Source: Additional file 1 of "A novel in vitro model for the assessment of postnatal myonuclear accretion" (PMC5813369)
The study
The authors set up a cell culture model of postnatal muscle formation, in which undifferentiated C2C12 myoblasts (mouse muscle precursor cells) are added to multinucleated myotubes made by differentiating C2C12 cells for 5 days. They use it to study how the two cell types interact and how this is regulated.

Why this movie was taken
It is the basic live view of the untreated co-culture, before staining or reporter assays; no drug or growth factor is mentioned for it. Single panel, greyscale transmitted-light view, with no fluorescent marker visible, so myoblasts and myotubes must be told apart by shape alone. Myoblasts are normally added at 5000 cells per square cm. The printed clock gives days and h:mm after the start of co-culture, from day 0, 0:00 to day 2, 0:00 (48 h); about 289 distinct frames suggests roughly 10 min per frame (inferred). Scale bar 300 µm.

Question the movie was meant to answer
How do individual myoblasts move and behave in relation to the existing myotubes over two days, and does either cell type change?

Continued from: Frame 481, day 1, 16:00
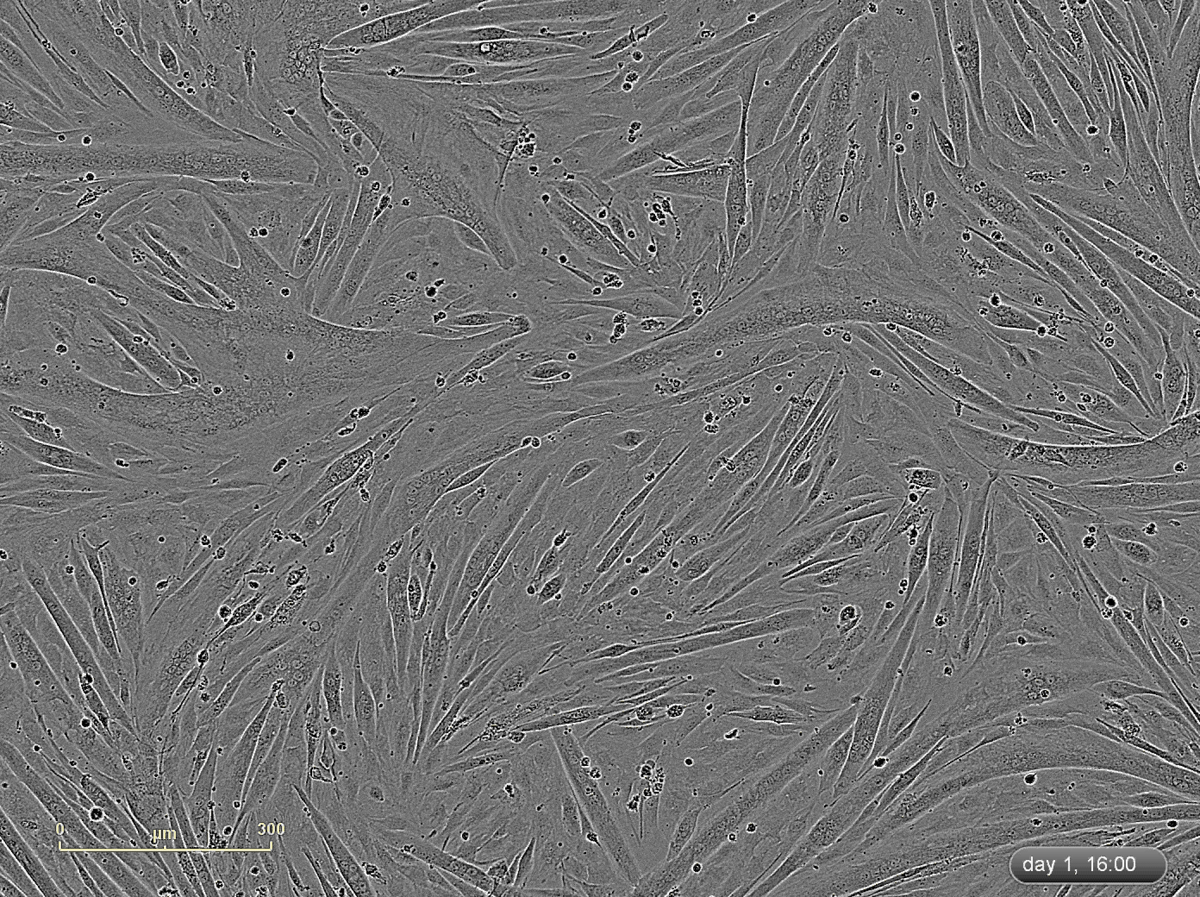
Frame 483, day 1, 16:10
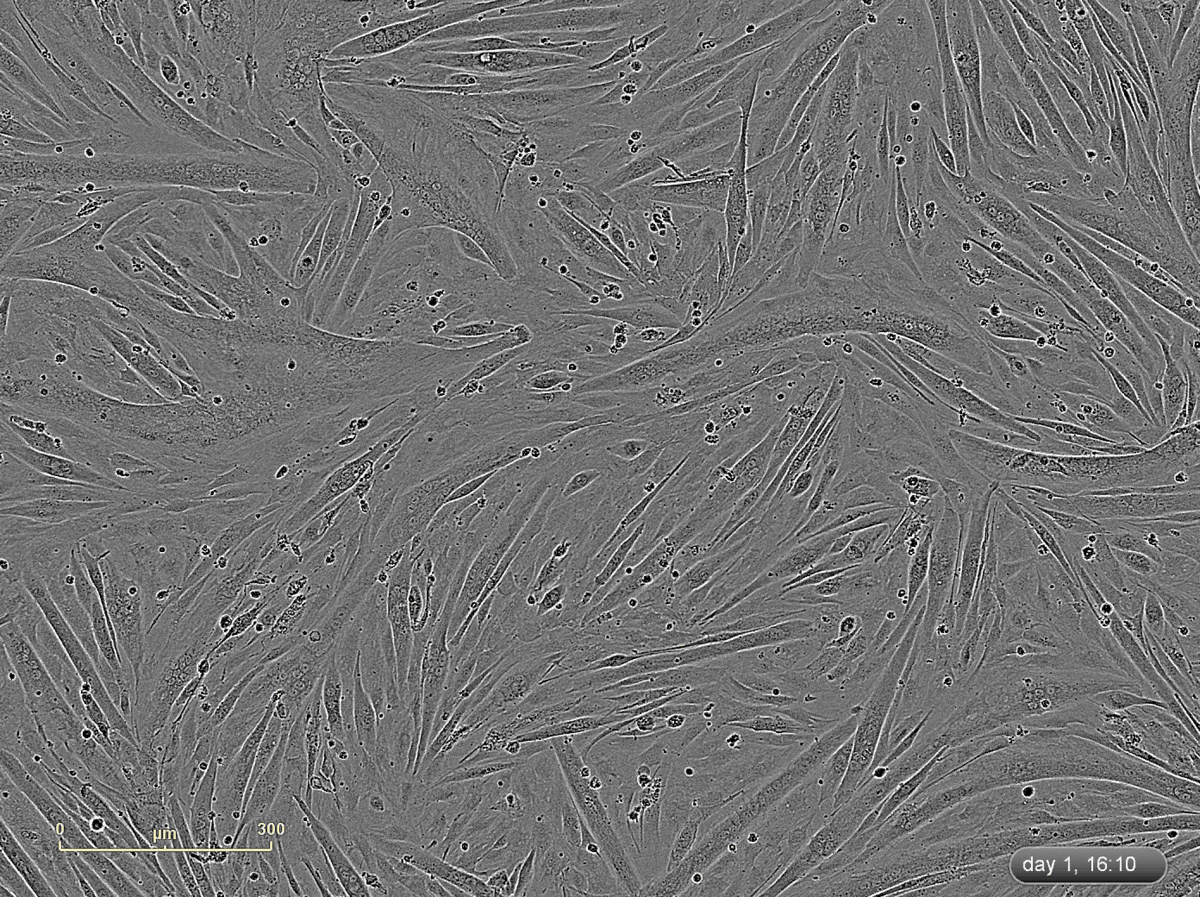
The culture is close to steady over these 10 minutes, with cell-surface movement outpacing any change in the myotubes. The myoblast-like cell at the tips of the upright myotubes keeps its wedge form at 16:05, then looks flatter and less refractile by 16:10, with one round, bright-rimmed body left at its upper edge. Continued adhesion and actin-driven spreading would explain this and modestly support the recovery reading. The leftover body could be a retained bleb, a large vesicle or a neighbouring cell, so a rearranging cluster is not excluded. The cell stays distinct from the myotubes.

To its lower left, a compact refractile cell becomes slightly more oval but neither divides nor spreads, so its fate is open. The contracted cluster on the broad myotube at upper left persists without clear further break-up, leaving early apoptosis likely but unproven. Dark patches on the curved myotube also remain, with no visible merger or nuclear transfer. The slight whole-field shift is not migration.

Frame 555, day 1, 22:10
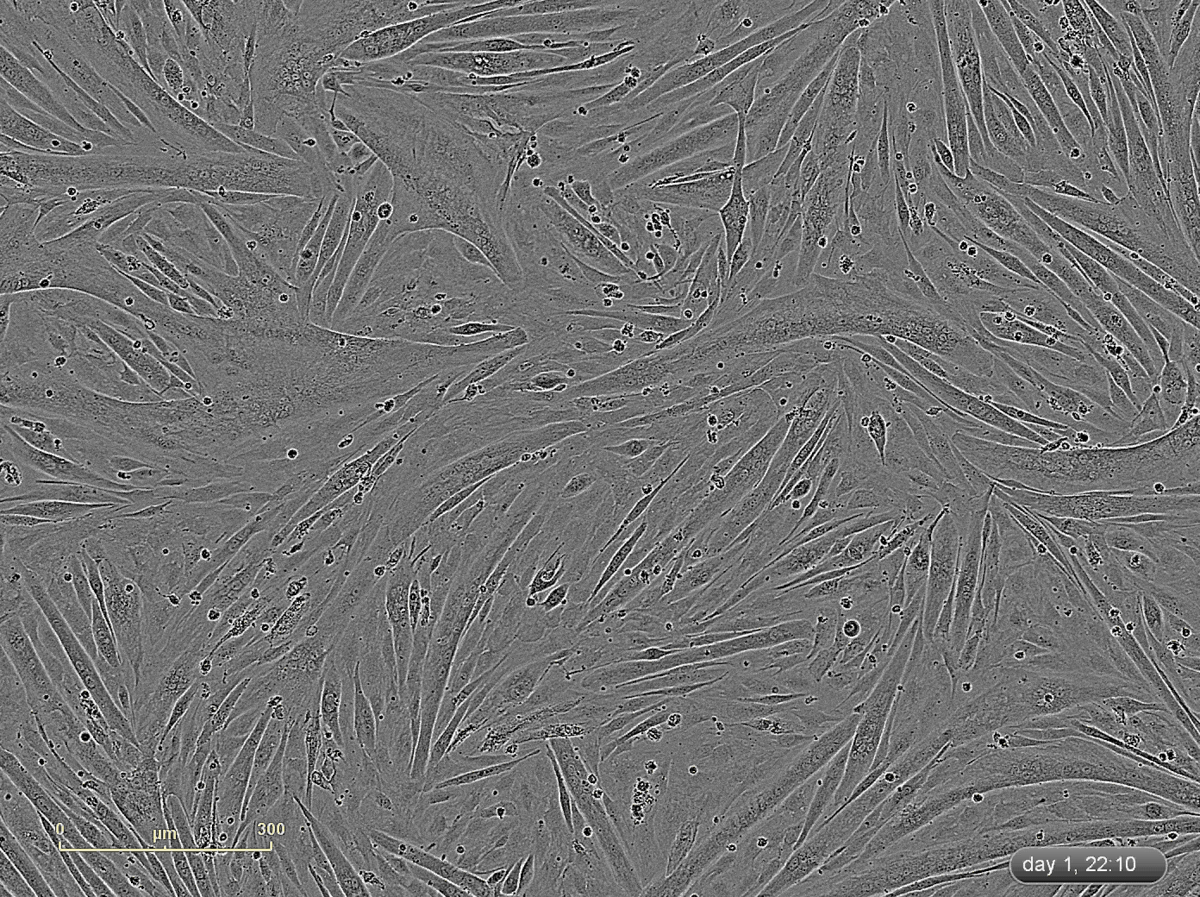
The myoblast-like cell at the tips of the upright myotubes proves to be alive and motile: it leaves the tubes instead of fusing with them. It stays near the tips as a granular oval until about 18:10, then crawls toward the branched myotube, grows a trailing tail by 20:10, and shortens it by 22:10, for a net move of roughly 90 µm. Front adhesion with slow, myosin-driven rear release probably explains this shape. That supports recovery and argues against apoptosis or a rearranging cluster.

The refractile cell to its lower left becomes a smooth sphere and remains undivided for hours, too long for ordinary mitosis, so it is probably detaching or dying. In the upper-centre gap, the slender dark cell draws into a thicker, several-armed body, so its contact with the arched myotube has not visibly led to merger.

On the curved myotube, the dark patches shift to its upper edge and shrink, leaving a more uniform granular surface. Surface cells or debris moving off fit best; uptake by fusion remains unproven.

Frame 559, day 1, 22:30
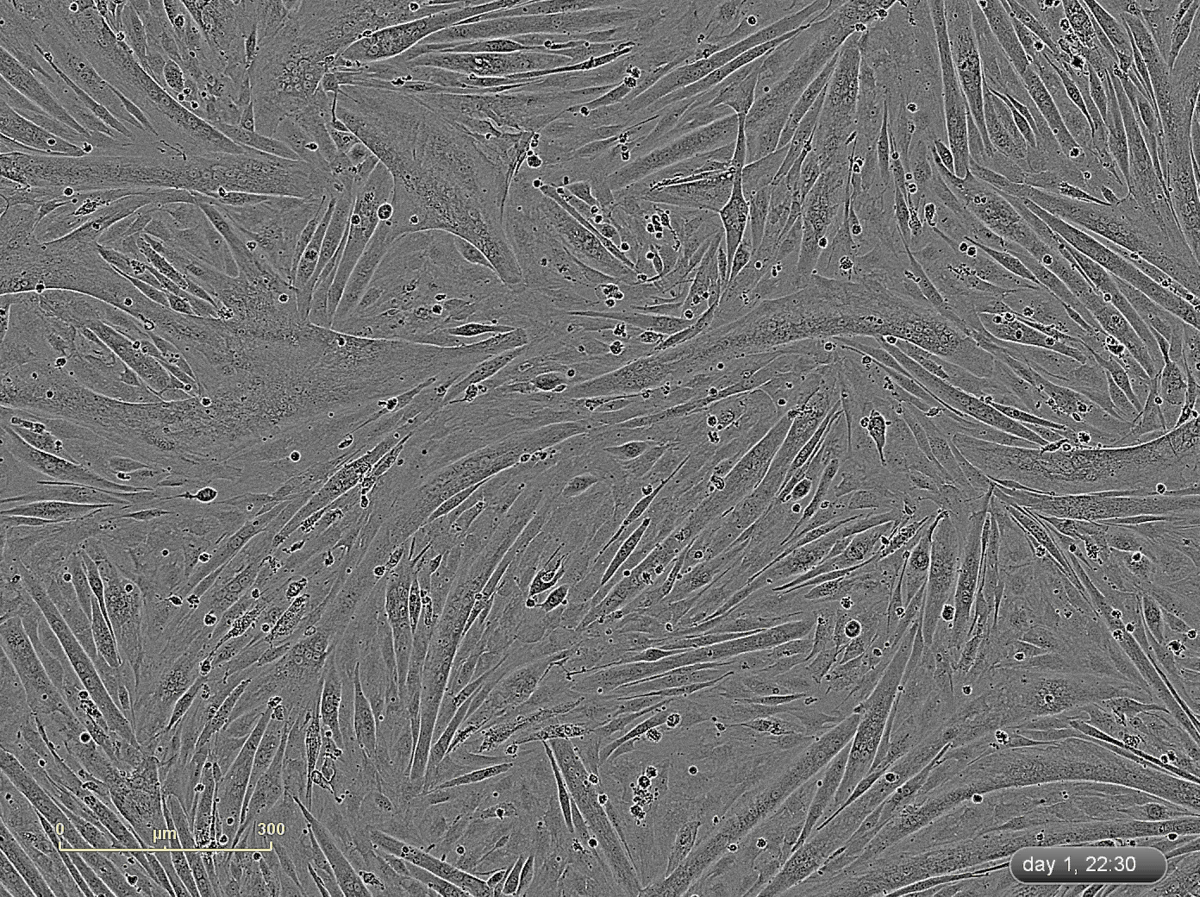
A mononucleated cell wedged between the upright myotubes at right rounds up within about 10 minutes, while the tubes flanking it keep their outlines. A narrow dark strip lies between the tubes at 22:20, a lobed, refractile body stands there at 22:25, and it has tightened into a compact sphere by 22:30. Rapid cortical actomyosin contraction with loss of adhesion probably drives this. Entry into mitosis would look like this, and so would early apoptosis. No split is visible, and the lobes at 22:25 could be blebs, so its fate is open. At left, a cell near the tips of the slender horizontal tubes also appears newly compact and refractile.

The motile myoblast-like cell below the branched myotube keeps its short tail and hardly moves, so its crawling has slowed or paused. The smooth sphere to its lower left remains undivided, further weakening a mitotic reading. Myotubes are otherwise steady, with no visible fusion; whole-field shifts are not migration.

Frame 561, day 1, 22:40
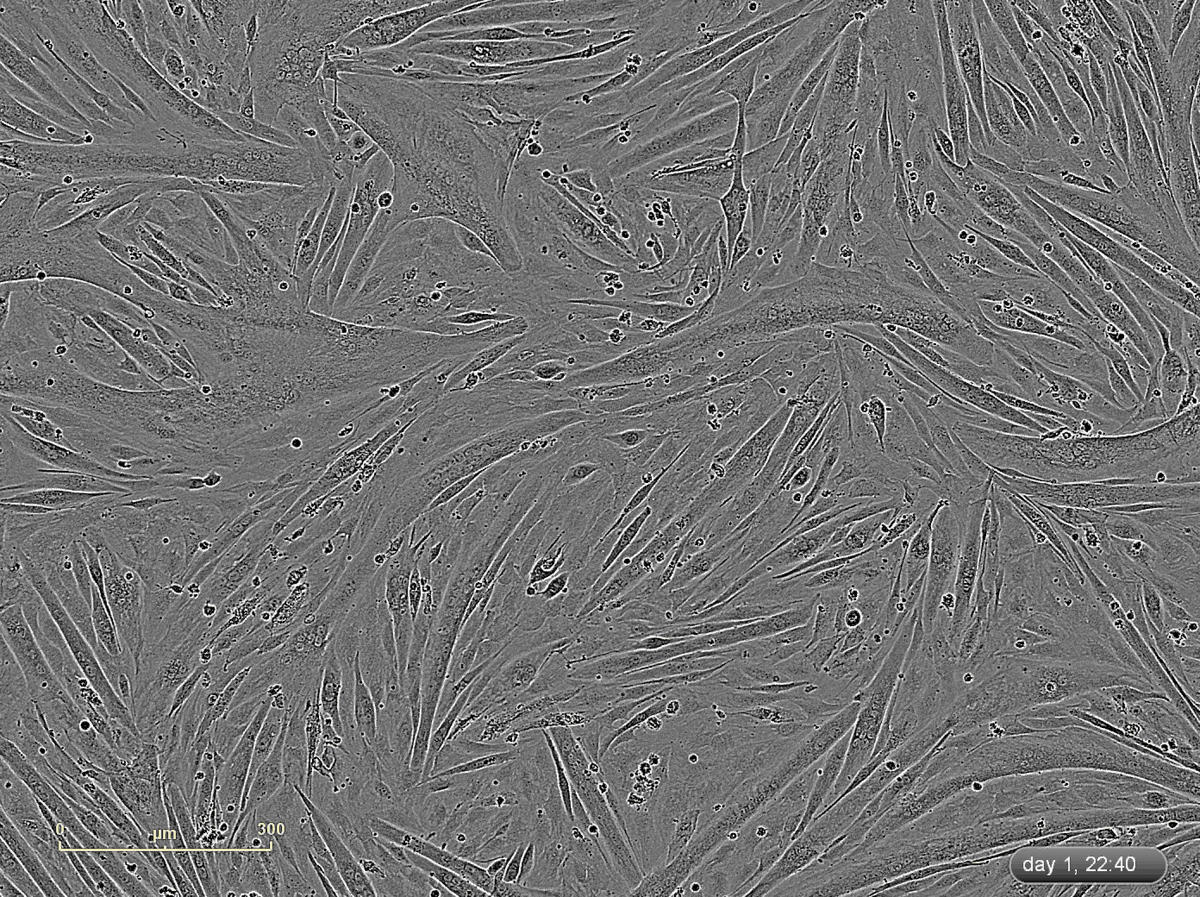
A mononucleated cell completes division at left, near the tips of the slender horizontal myotubes, showing that some unfused cells are still cycling almost two days into co-culture. The compact cell noted there becomes two adjoining bodies at 22:35, roughly in line with the neighbouring tubes. By 22:40 both are darker, less rounded and still close together, as expected when the cytokinetic ring has pinched the cell and the daughters begin to re-adhere. It could be an added myoblast or a resident reserve cell.

The cell that rounded between the upright myotubes behaves differently: its smooth outline turns granular and knobbly by 22:35 and stays so at 22:40, with no paired daughters. Cortical blebbing in early apoptosis now seems more likely than mitosis, although dividing cells can also bleb.

The motile cell below the branched myotube keeps its tail and barely moves, and the smooth sphere remains undivided. The myotubes hold their outlines, with no visible fusion.

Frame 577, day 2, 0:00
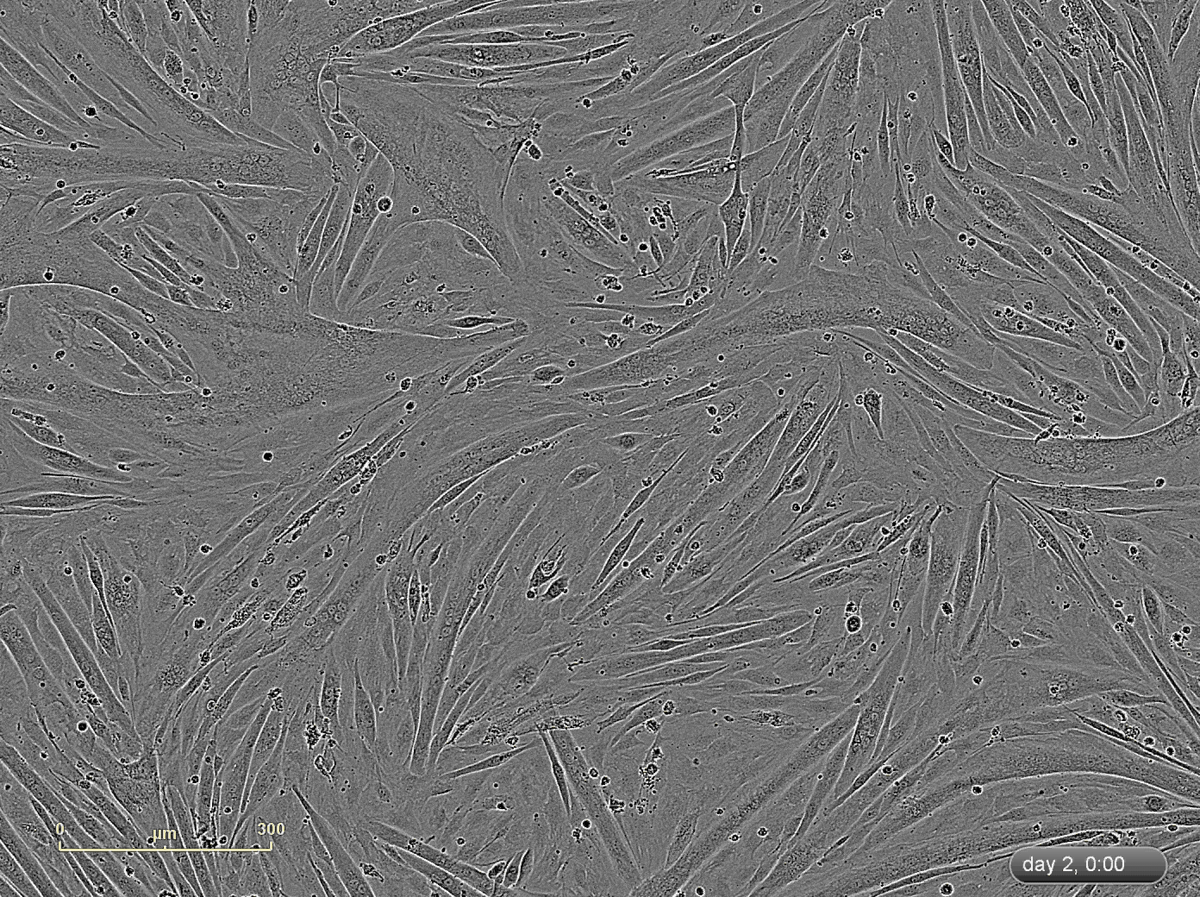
The newly divided cells at left re-adhere quickly: the two dark bodies near the tips of the horizontal tubes are lost to view by 22:55, leaving only flat, pale cells there. Restored integrin contacts and actin spreading probably explain this, as in earlier divisions. The cell between the upright myotubes becomes somewhat smoother but stays compact and unpaired for over an hour, so ordinary mitosis is now unlikely; arrest or death is more probable.

Dead-cell material is also turning over. A lobed, refractile body stands out among the lower-left tubes by 23:20 and persists, probably a cell blebbing, while the fragment cluster in the lower gap loosens. The motile cell below the branched myotube barely advances and its tail looks shorter.

The myotubes keep their outlines to the end. Over 48 hours, myoblast-like cells spread, crawled, divided and probably died, while myotubes remodelled their edges and tips. No fusion was resolved, but without a nuclear or lineage marker, accretion cannot be excluded.

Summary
This culture combines postmitotic, multinucleated myotubes with cycling myoblasts, which can adhere, crawl, divide, die or fuse. The added myoblasts landed as spheres from 0:10 on day 0; about 145 round cells were present at 0:15–0:20. Most had spread by 0:35–1:20, probably through integrin contacts and actin protrusion, and then became indistinguishable from resident unfused cells. A wave of mitosis followed: clear divisions began at about 1:40, and roughly 80–90 are visible before 15:00 on day 0. Only about a dozen follow in the remaining 33 h, the last clear one at day 1, 22:35. Most cells that divided therefore did so early, and then probably left the cycle. Refractile small bodies about doubled between day 0, 12:00 and the morning of day 1, then stayed roughly level; some are dying cells or their remnants.

The myotubes persisted but were not static. The large branched one withdrew its thin upper sheets to a smoother arc by 12:10, then regained a broad, pale margin by day 1, 3:50, perhaps partly an overlying flat cell. Its nuclei came to be seen in single file by day 0, 18:00–21:20. Other tips retracted or extended over hours. Several tubes, notably the arched one at lower right and the sheet-like one at left, looked broader, flatter and more granular by day 1, 16:00 and stayed so at day 2, 0:00.

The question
The movie answers it partly. Myoblast-like cells spread, divide in place, and move individually, often along myotubes; contact does not commit them to fusion. The best case crawled up the upright tubes at right (day 1, 6:50–13:50), rounded, re-spread by 15:45 and had left by 22:10. Both cell types changed shape: newcomers from spheres to spindles or flat cells (0:10–1:20), myotubes at their edges, tips, nuclear arrangement and apparent width (compare 0:00 with day 1, 16:00). Fusion was neither resolved nor excluded. Lineage is uncertain after spreading, and although nuclei show in some broad tubes, new ones cannot be told from old.

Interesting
1. The divisions are strongly front-loaded, as if most added myoblasts finished about one cycle and then stopped. In primary myoblasts, myogenin-positive cells divide at most once more (PMC7890983). I am confident of the fall in division rate, less that each cell divided once or that the dividing cells were all added ones. Labelled myoblasts with a cell-cycle and a myogenin reporter, plus EdU, would show whether the wave ends in differentiation or quiescence.

2. A myoblast-like cell contacted myotubes for hours, then left. Adhesion may be reversible until the cell expresses fusogens. I am confident of the departure, less of its identity and cause. Labelled myoblasts carrying myogenin and Myomaker reporters would show whether leavers lack the fusion programme.

3. Adjacent myotubes at left and lower right became broad, granular sheets with less distinct boundaries. Myotube–myotube fusion, accretion or simple flattening could each do this. I am moderately sure of the broadening and unsure of its mechanism. Cytoplasmic mixing between two differently labelled myotube populations, plus nuclear counts and volume imaging, would separate these; myotube-only wells would test dependence on added cells.

